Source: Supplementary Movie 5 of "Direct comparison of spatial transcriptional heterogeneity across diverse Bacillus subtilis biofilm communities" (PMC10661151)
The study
The authors compare gene expression between populations of B. subtilis NDmed taken from swarming plates, static liquid cultures and planktonic cultures, and follow submerged biofilms (at the solid-liquid interface) by time-lapse confocal microscopy.

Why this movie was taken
To track live and dead cells in a submerged biofilm, for comparison with the carbon metabolism reporters filmed in other movies. The strain is NDmed-GFP (GM3649), which carries gfp under the IPTG-inducible Phyperspank promoter and serves as a general cell label (green). Propidium iodide (red) marks dead cells; yellow is overlap of green and red. Submerged biofilms were grown without shaking at 30 °C in microscopy-grade 96-well plates; the paper's standard medium is a synthetic one with glucose. Single panel: a 3D Imaris projection of a confocal stack seen in perspective inside a box. One image per hour for 48 h; the printed clock runs from 0 to about 47 h. Scale bar 30 µm.

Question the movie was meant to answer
How do the amounts and positions of live and dead cells change over time in the submerged biofilm?

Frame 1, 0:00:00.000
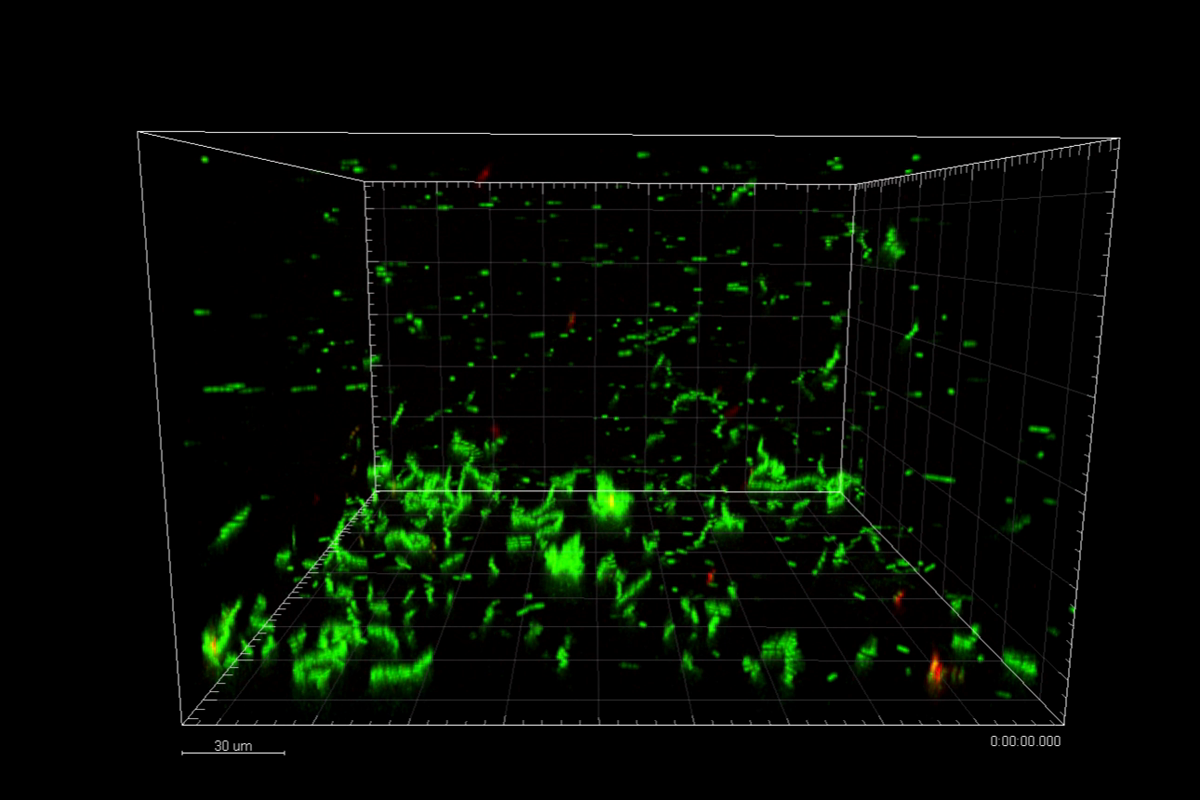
The wells hold a young population of *B. subtilis* NDmed that is just beginning to colonise the solid floor beneath still liquid. Live cells make GFP from the IPTG-induced Phyperspank promoter, so GFP marks cells that can hold the protein and says little about their metabolic choices. Propidium iodide enters cells whose membrane has failed and binds their nucleic acids, so it mainly reports death; in biofilms of other species it also stains DNA and RNA outside cells and can make living cells score as dead (PMC6482146). In other work, this species splits between motile single cells driven by SigD and non-motile chains that, once SinR repression is relieved, secrete exopolysaccharide and TasA fibres. Growth then draws down glucose and oxygen, and starvation, autolysins or sibling toxins can kill part of the community. The movie will ask when and where death appears over 48 h.

At the start, nearly all cells are alive. Single rods, short chains and a few compact clusters sit on the floor, with much bare surface between them; their height is partly axial blur. Above them, scattered short rods and dots are probably swimming or drifting cells caught in single optical planes, and a few longer chains also hang in the liquid. Propidium iodide marks only isolated cells, some within or beside live clusters, probably casualties carried over from the inoculum. No continuous biofilm exists yet.

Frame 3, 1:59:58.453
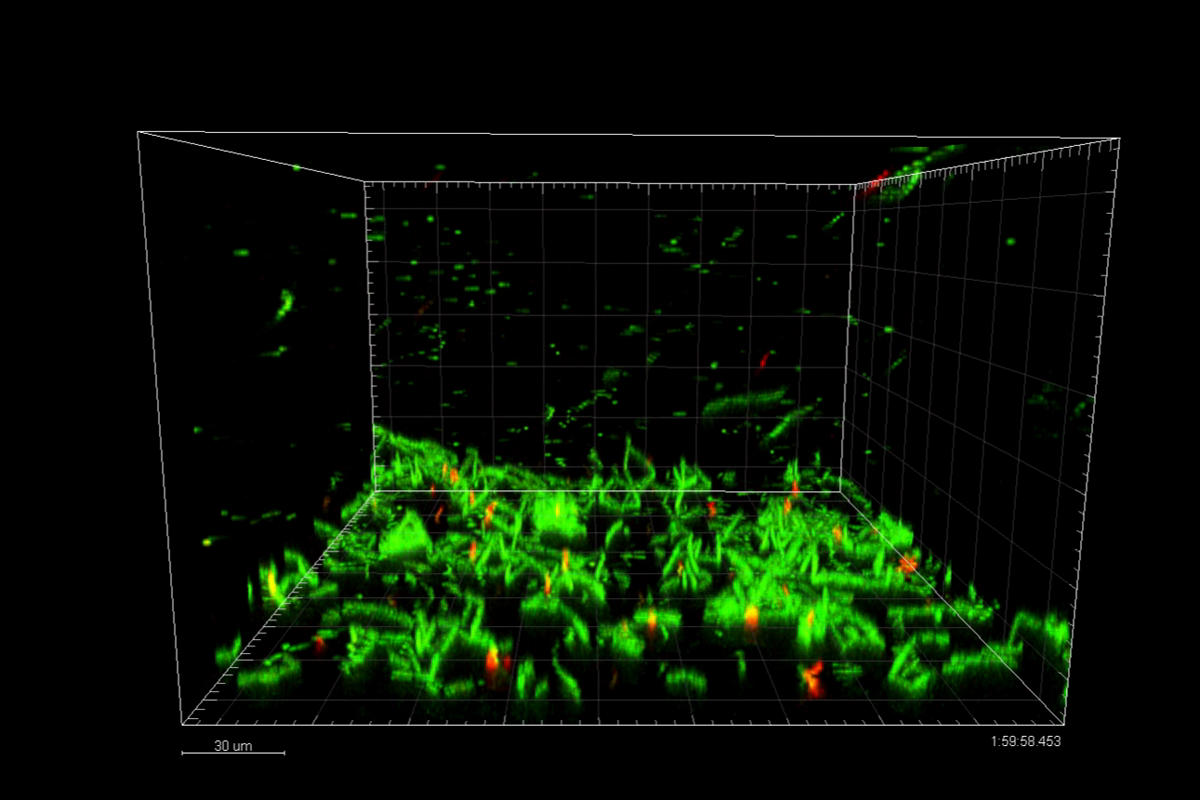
Live cells are now colonising the floor quickly as non-motile chains. Within the first hour the scattered short rods there largely gave way to meandering chains, and by two hours chains and side-by-side bundles cover most of the surface, with bare gaps between them. Division without daughter separation would produce this, probably with SigD-driven autolysins low and motility off; in a companion film of a *hag* and *tapA* reporter strain, such early floor chains express the matrix gene *tapA* and little *hag*. GFP signal on the floor rises about 2.5-fold in two hours, a gain that two doublings could supply. The liquid above has fewer live rods, so settling may add to it, although a few long chains still drift there. Many floor chains change position between hours, so attachment is probably still loose.

Propidium iodide now marks more cells, mostly single cells on the floor among live chains, yet they remain a small minority. Carry-over from the inoculum may not explain them all; some may have died here or settled already dead. Their scatter gives no sign of a starved zone.

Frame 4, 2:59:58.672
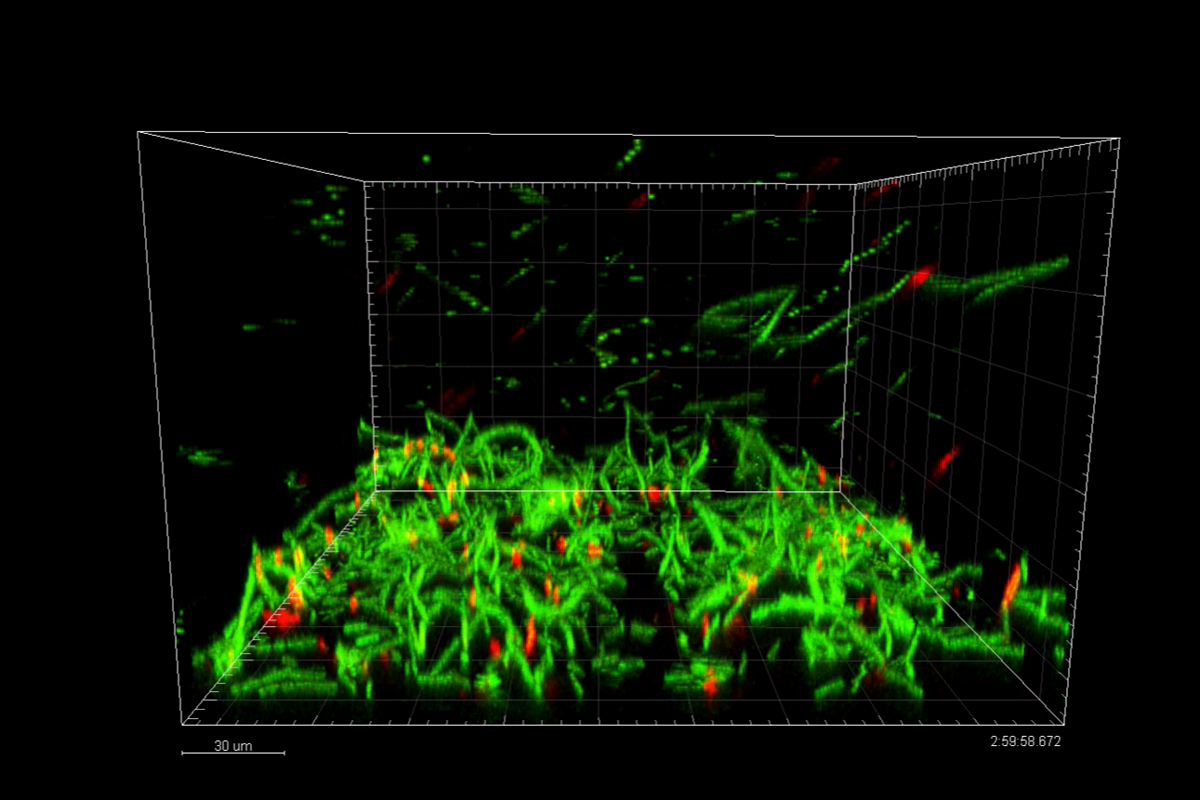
The live population is growing mainly by lengthening its chains, and these now interweave into a nearly continuous mesh over the floor, leaving one conspicuous open lane. Several chains bend or arch into the liquid, including a broad loop near the back. Sister cells that stay joined keep adding length along one line, so a chain held by neighbours or the floor probably buckles upward, giving the layer its first real thickness. Long live chains also hang in the liquid, so chaining does not seem to require attachment; some may be settling and adding to the mesh.

Propidium iodide now marks clearly more cells, though still a minority. They are dispersed through the mesh, and a few form a short row near the back, possibly along one chain. With living neighbours so close, local nutrient exhaustion seems unlikely; autolysin damage, prophage induction or settling of dead cells are possible causes. Dead cells also drift above, one apparently touching a long live chain.

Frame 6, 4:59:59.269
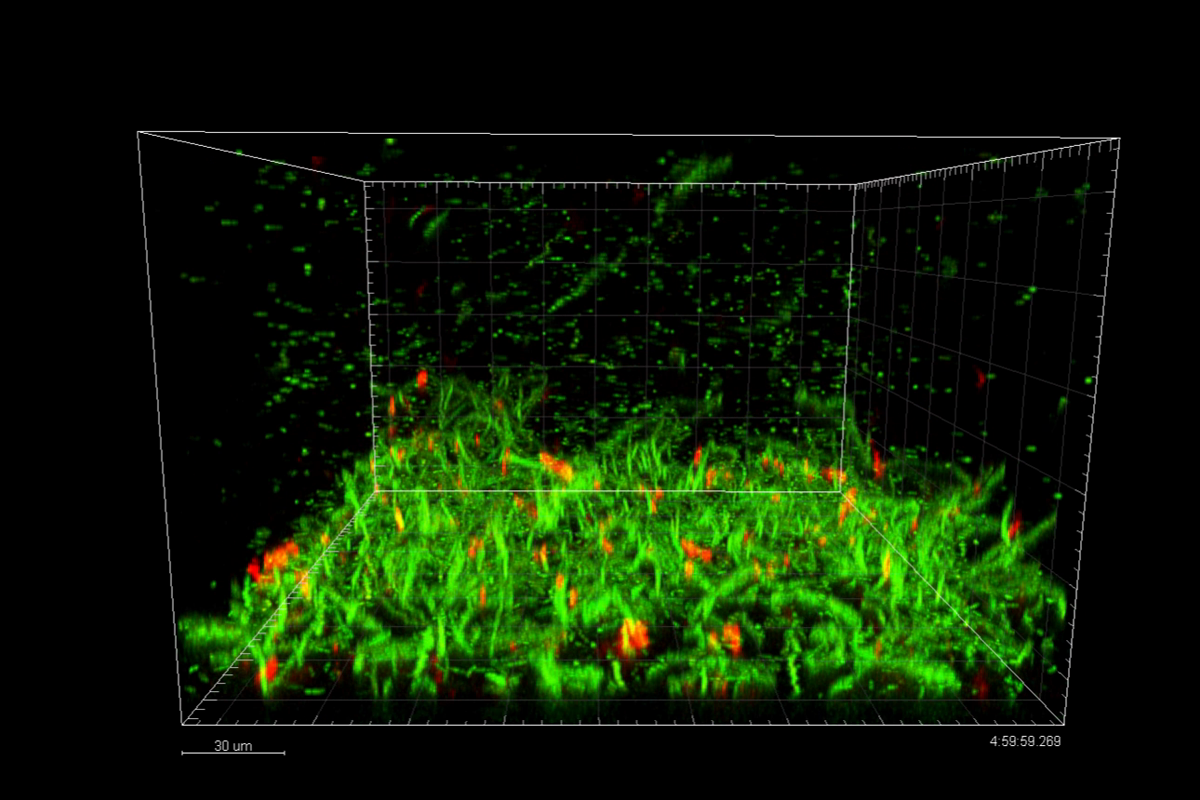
The community now splits into two visible live populations: a closing mesh of chains on the floor and a crowd of single cells above it. Chains keep growing and packing until the open lane fills, leaving only small gaps near the front, and the tallest loops stand out along the back. At four hours the liquid was almost empty, with most of the long drifting chains gone, perhaps settled. Within the next hour it filled with hundreds of live specks and short dashes, a more than fivefold rise. Such a jump outpaces division of the few cells left there, so they probably arrived from the mesh or elsewhere in the well. Swimming cells would be caught in one optical plane each, as here. In a companion film, single cells expressing the flagellin gene *hag* fill the liquid in the same hour while chains expressing *tapA* stay on the floor, so SigD switching on flagella and separating autolysins is the likely cause, though swimming itself is not resolved here and passive shedding may contribute.

Propidium iodide still marks a dispersed minority, with no clear rise relative to live cells. A few dead cells now form compact clumps near the front and one side, perhaps neighbours dying together or debris trapped by chains.

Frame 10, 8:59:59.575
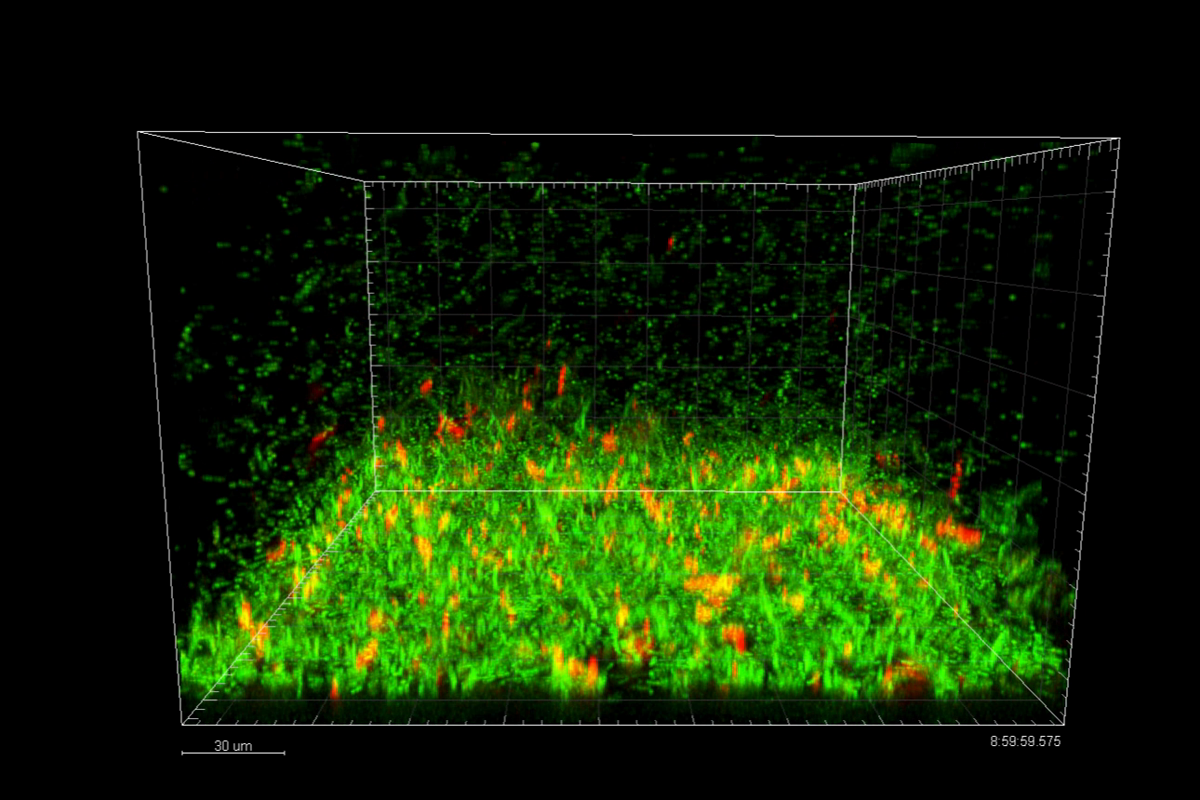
The floor community is changing from a mesh of long chains into a dense carpet of short cells. Chains that were easy to trace at five hours become hard to follow by seven, as short rods and specks fill the spaces between them and crowd just above. The tall loops at the back fade, so the layer gains density more than height. Chains separating into single cells would explain this and help feed the liquid population, probably as SigD-driven autolysins rise; cells settling or dividing between chains could contribute.

Propidium iodide marks more cells and clumps throughout the carpet, still without a distinct dead zone. A dead cell raised above the floor near a back corner, and a clump along the same side, stay almost in place for four hours. The layer is thus probably firmer than when chains shifted hourly, perhaps through matrix and crowding, and part of the rise is lasting corpses accumulating. Overlap with GFP may mean recent death or live neighbours in projection.

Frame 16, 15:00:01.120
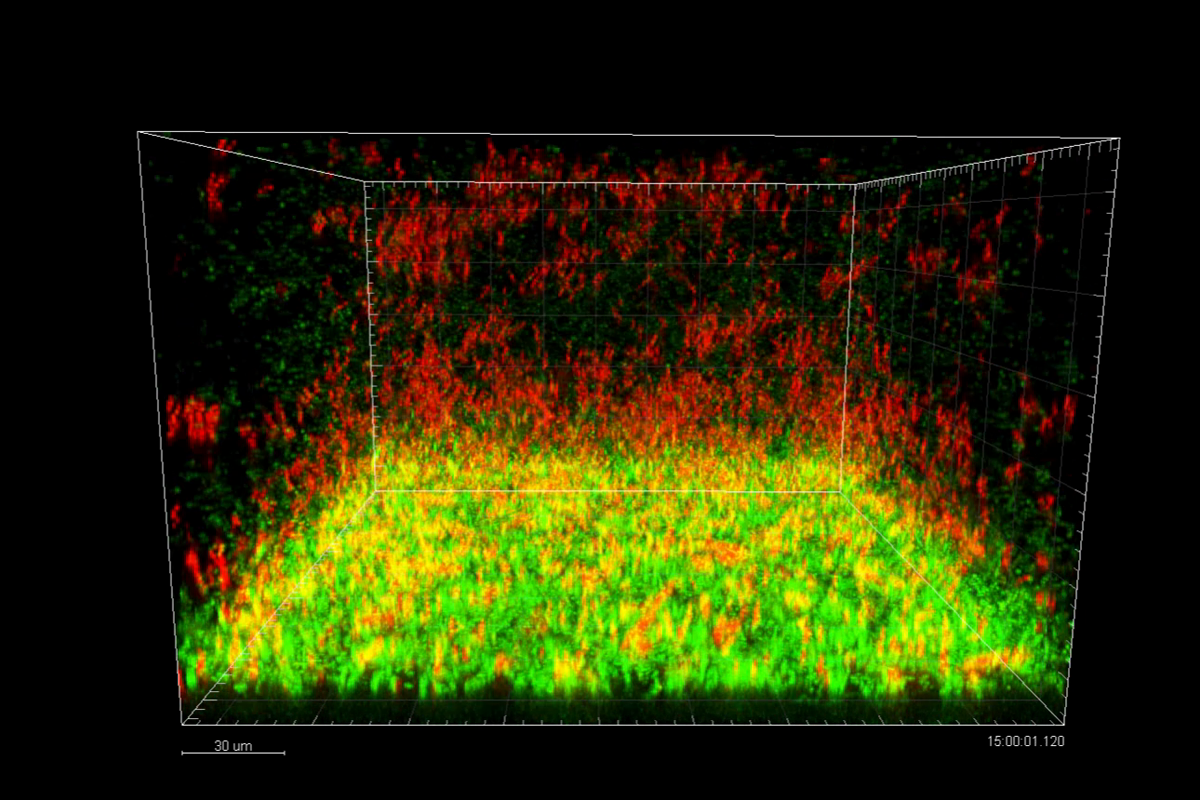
Death now spreads through the community and, for the first time, takes on a spatial pattern. Little changes until ten hours, but by eleven, propidium iodide marks scattered cells at many heights in the liquid. Over the next four hours these multiply fastest just above the carpet, forming a loose, mostly dead layer over a floor that still holds abundant GFP-positive cells. At fifteen hours a second, patchy crowd of dead cells lies near the top of the imaged volume, many in clumps.

The onset across depth could reflect a cue shared across the well, such as falling oxygen, with autolysins or prophage as possible executioners. Yet live specks barely decline between ten and eleven hours while dead objects, larger than the live ones, more than triple, so many probably drifted or sank in as clumps that were already dead. Live specks then fall to less than half by fifteen hours, through death, settling or departure. In companion wells the glycolytic *cggR* reporter stays bright until about fifteen hours and the toxin reporter *skfA* is barely detectable, which weakens glucose exhaustion and Skf killing as first triggers, although stable reporter protein can lag. Dead cells in the liquid show little GFP, probably because it leaks out. Overlap rises within the carpet, especially toward the back, so death probably increases there too, although projection mixes neighbours.

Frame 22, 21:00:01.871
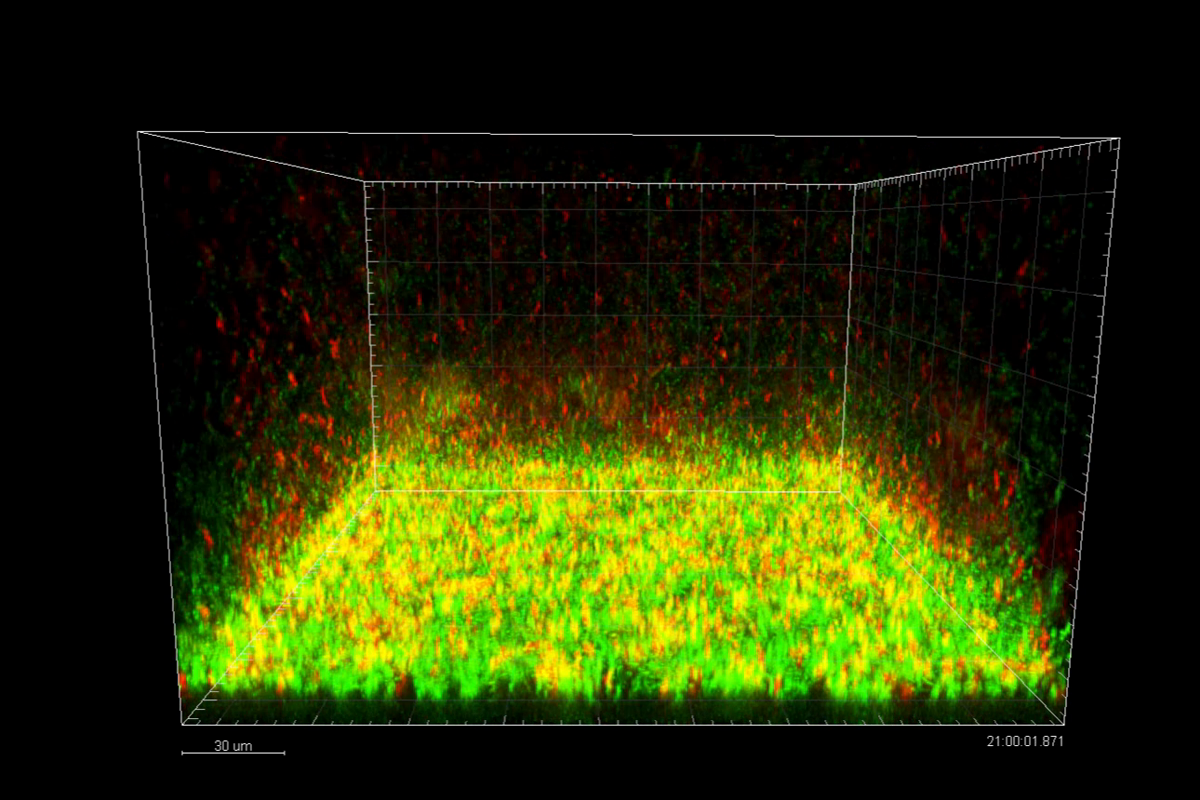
The liquid is losing its dead cells while the floor community becomes an intimate mixture of live and dead. The clumped dead crowd near the top is almost gone by sixteen hours. Sinking or drifting out of view would explain so abrupt a loss better than decay in place. The dead layer over the carpet persists, becomes more diffuse and extends upward by about eighteen hours, then thins to scattered cells by twenty-one. Its loose cells have probably settled into the carpet or lysed, with nucleases removing the DNA that holds propidium iodide, though the denser carpet may also dim signal from above.

Within the carpet, GFP and propidium iodide overlap more evenly, and large live-only patches shrink. Settling corpses and death in place could both contribute. GFP-rich cells remain abundant throughout, so the community is not collapsing; survivors may be feeding on released nutrients. Faint mixed patches that shift hourly above the carpet are probably drifting aggregates.

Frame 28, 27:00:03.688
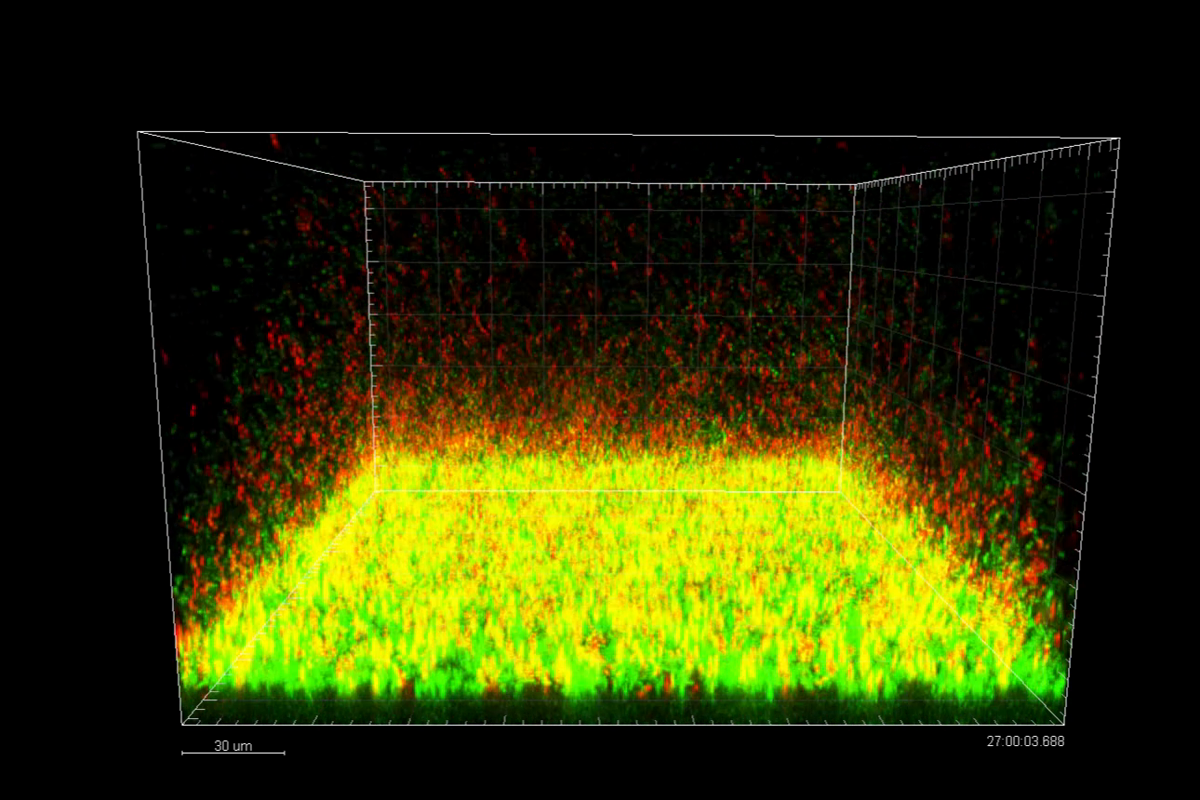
Death rises again over the carpet, peaks near 24 hours and then falls back, so the clearing of dead cells at twenty-one hours was only a lull. Propidium iodide-positive cells multiply over the carpet from twenty-two hours and reach highest into the liquid around twenty-four. By twenty-six they have drawn down into a denser band at its surface, with a few spreading upward again at twenty-seven. GFP-positive cells move with them: the upper edge of the carpet loosens and reaches slightly higher at 23-24 hours, then returns by twenty-six. This joint rise fits shedding of live and dead cells from the carpet, although new death at the surface and settling from above could also feed the band. The hazy drifting patches disappear by about twenty-four hours.

In the carpet, propidium iodide climbs sharply between twenty-two and twenty-four hours and then holds, so overlap with GFP becomes nearly uniform, while GFP-only cells persist mainly along the base at the front edge. Survivors may therefore be concentrated near the floor. Starvation and autolysis could drive the rise. Overlap may mean recently dead cells still holding GFP, but crowded neighbours merge in projection and propidium iodide can bind DNA outside live biofilm cells (PMC6482146), so it overstates death. The carpet stays intact, with no lasting gain in height.

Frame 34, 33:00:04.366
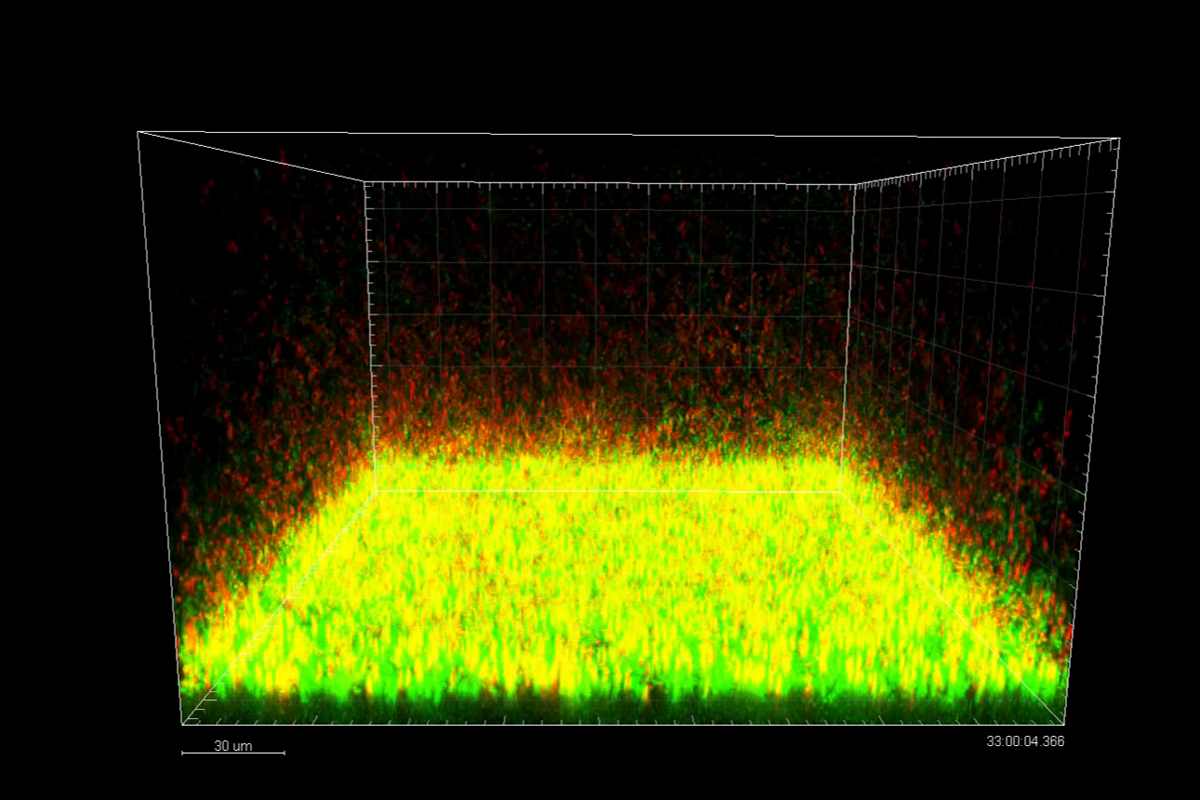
The second rise in death has levelled off, and the community is settling into a slow, near-steady state. Propidium iodide-positive cells thin out and dim gradually in the upper liquid, while the mostly dead band over the carpet persists but becomes more diffuse. Loss by settling, lysis and DNA breakdown therefore probably now matches or exceeds the supply of corpses, though less light reaching or leaving the upper liquid could add to the dimming.

Within the carpet, patches dominated by propidium iodide shrink and overlap with GFP becomes more even. Survivors may be regrowing on nutrients released by lysed neighbours, or GFP may be building up in non-growing cells; signal saturation could also hide dead-only patches. GFP-only cells persist at the base along the front, and some GFP-positive specks lie among the dead cells just above the carpet. The carpet gains no clear height, so any new growth is probably roughly balanced by loss.

